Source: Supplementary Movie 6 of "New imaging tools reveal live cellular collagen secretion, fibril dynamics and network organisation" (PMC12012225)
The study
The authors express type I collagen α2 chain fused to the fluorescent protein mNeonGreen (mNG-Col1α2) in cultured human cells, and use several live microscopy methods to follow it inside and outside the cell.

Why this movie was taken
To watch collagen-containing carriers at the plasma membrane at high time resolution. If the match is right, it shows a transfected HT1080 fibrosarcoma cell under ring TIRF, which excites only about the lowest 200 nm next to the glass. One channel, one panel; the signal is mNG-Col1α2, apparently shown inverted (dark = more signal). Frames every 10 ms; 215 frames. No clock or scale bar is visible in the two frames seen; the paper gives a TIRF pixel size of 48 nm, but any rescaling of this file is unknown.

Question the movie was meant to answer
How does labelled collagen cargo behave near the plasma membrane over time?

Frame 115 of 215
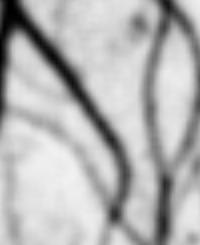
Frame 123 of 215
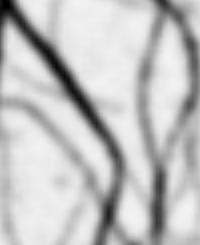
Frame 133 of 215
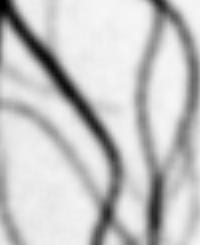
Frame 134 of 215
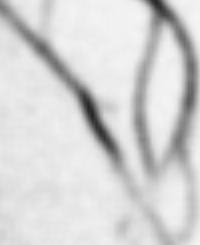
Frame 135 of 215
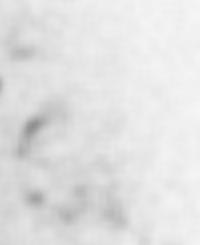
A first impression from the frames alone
The diagonal fibre peels into a thin straight core, exposing a composite built of separable strands. Seen: within one frame the upper part of the diagonal loses much of its signal but stays continuous and sharp. A short collagen-rich stretch with tapered ends remains at mid-length. Beyond the old bend the fibre continues straight as a thin strand, roughly along the fine link seen at frames 117-133, instead of turning into the bridge. Inference: the core probably always ran into the fine link, and the collagen that turned into the bridge was a second strand bundled on the core. This independently supports the frame 68-87 front being a separable second fibril, because a fused coating should not come off cleanly and leave a continuous core. It suggests that layered growth leaves a weak sliding interface inside a young fibre.

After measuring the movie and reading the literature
Tearing collagen network leaves a half-strength fibre behind
Just before a cell-grown collagen network disappears from view, one thick fibre loses about half its fluorescence along one stretch but stays sharp and unbroken, as if one of its bundled strands had been pulled away and another left in place.

This is a single event: one fibre, one frame, one recording. No file opened can resolve the strands, give a z-stack or show the cell, so the cause and the interface are untested.

The movie shows collagen laid down by a Saos-2 osteosarcoma cell, one frame every five minutes. It is Supplementary Movie 14, the source of Fig. 7A-D, not the TIRF movie. For about eight hours a diagonal fibre thickens in steps, which the authors read as fibrils growing along an existing one. Then, at frame 134, the fibres below and left of it are gone, and by 135 nothing is left.

The first reader's description holds. The upper diagonal keeps about half its signal by three versions of the measurement, with no broadening. The centre of a mid-length stretch keeps 81-102%, though with its tapered ends the figure is 77%. Beyond the old bend the remnant lies within 1-3 px of the fine link at seven of eight columns. The right part of a faint crossing fibre stays put while its left part vanishes, and the torn fibres leave no ghost. Defocus, stretching and frame blending therefore explain the upper segment poorly.

The best reading, at about 65%, is an unresolved bundle: the part tied to the bridge and lower left was removed, and a part tied to the upper right and the link stayed. Several things speak against it. The trunk, the other thick fibre in the torn area, left no visible strand. The tail carries less than half the signal of the upper remnant. One arm of the control fork is 23% dimmer. A ragged tear through one fused fibre remains possible.

Two of the reader's inferences fail. Signal turning towards the bridge appears at frames 84-96, but the link is first clear at 108, so the core did not always run into the link. The survivor may include the newest fibril. And the remnant is about 2.8 times brighter than the pre-front core, yet dimmer than the fibre after the first front. The tear is therefore not independent proof that the front was a separate fibril.

The paper already reports bundling and bifurcation, so separable strands are expected; it does not mention the tear. Movie 15, apparently an adjacent crop of the same recording, stops at frame 133. None of five other movies shows a second case in the frames viewed. Related work shows cells distorting collagen fibrils and fibrils shearing in tendon. This is a suggestive single case of a known kind.

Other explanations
1. Ragged tear through a single fused fibre, leaving a half-thickness remnant: not excluded; about 20%. The match to a link that was already a separate branch argues for strands; the bare trunk and the uneven remnant fit a ragged tear as well.
2. Tilt or defocus of the upper segment: should broaden it; width is unchanged and the neighbouring fork is sharp. About 8%. Lifting out of the plane could still explain the wider disappearance.
3. Twofold stretch and thinning: the right crossing stub stays within 1-2 px and the faint vertical fibre shifts only 3-6 px, drift about 2 px. About 5%.
4. Dark stretch made by recoil of a snapped strand: nowhere more than 2% above frame 133, so not needed; partial recoil is possible.
5. Splice or double exposure at 133-134: fork continuous, no ghost; under 3%. From 135 on, a field change cannot be ruled out.
6. Display scaling: frame 133 minima at the measured places are 17-50, not clipped, but gamma is unknown, so '50%' is approximate.

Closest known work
Nearest: PMC12012225 (source, opened). Same fibre; reports co-aligned growth, bundling and bifurcation. Left as new: one view of a bundle that appears to part lengthwise while its network is torn away. PMC6759523 (opened, passages): cells stretch and distort GFP-collagen fibrils and push them aside, and it cites snapping and recoil of fibronectin fibrils; lengthwise splitting of a collagen bundle does not appear in the passages read. PMC4606738 (opened, passages): fibrils in tendon transfer load by interfibrillar shear, 32 kPa; mature tissue under imposed load. PMC12595305 and PMC6080847 (search openings only): live tagged collagen I; not checked for splitting.

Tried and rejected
A core present from the start and leading into the link: rejected, the link appears about frame 108, after the bridge. Remnant equal to the pre-front level: rejected, about 2.8 times higher. Stretch, defocus and frame blending: no support. The automatic trace of frame 132 in a check ran to the image edge and was discarded; frames 132 and 133 agree in a check. The companion movie ends at 133, so it could not test the event. Seven literature searches found no closer case.

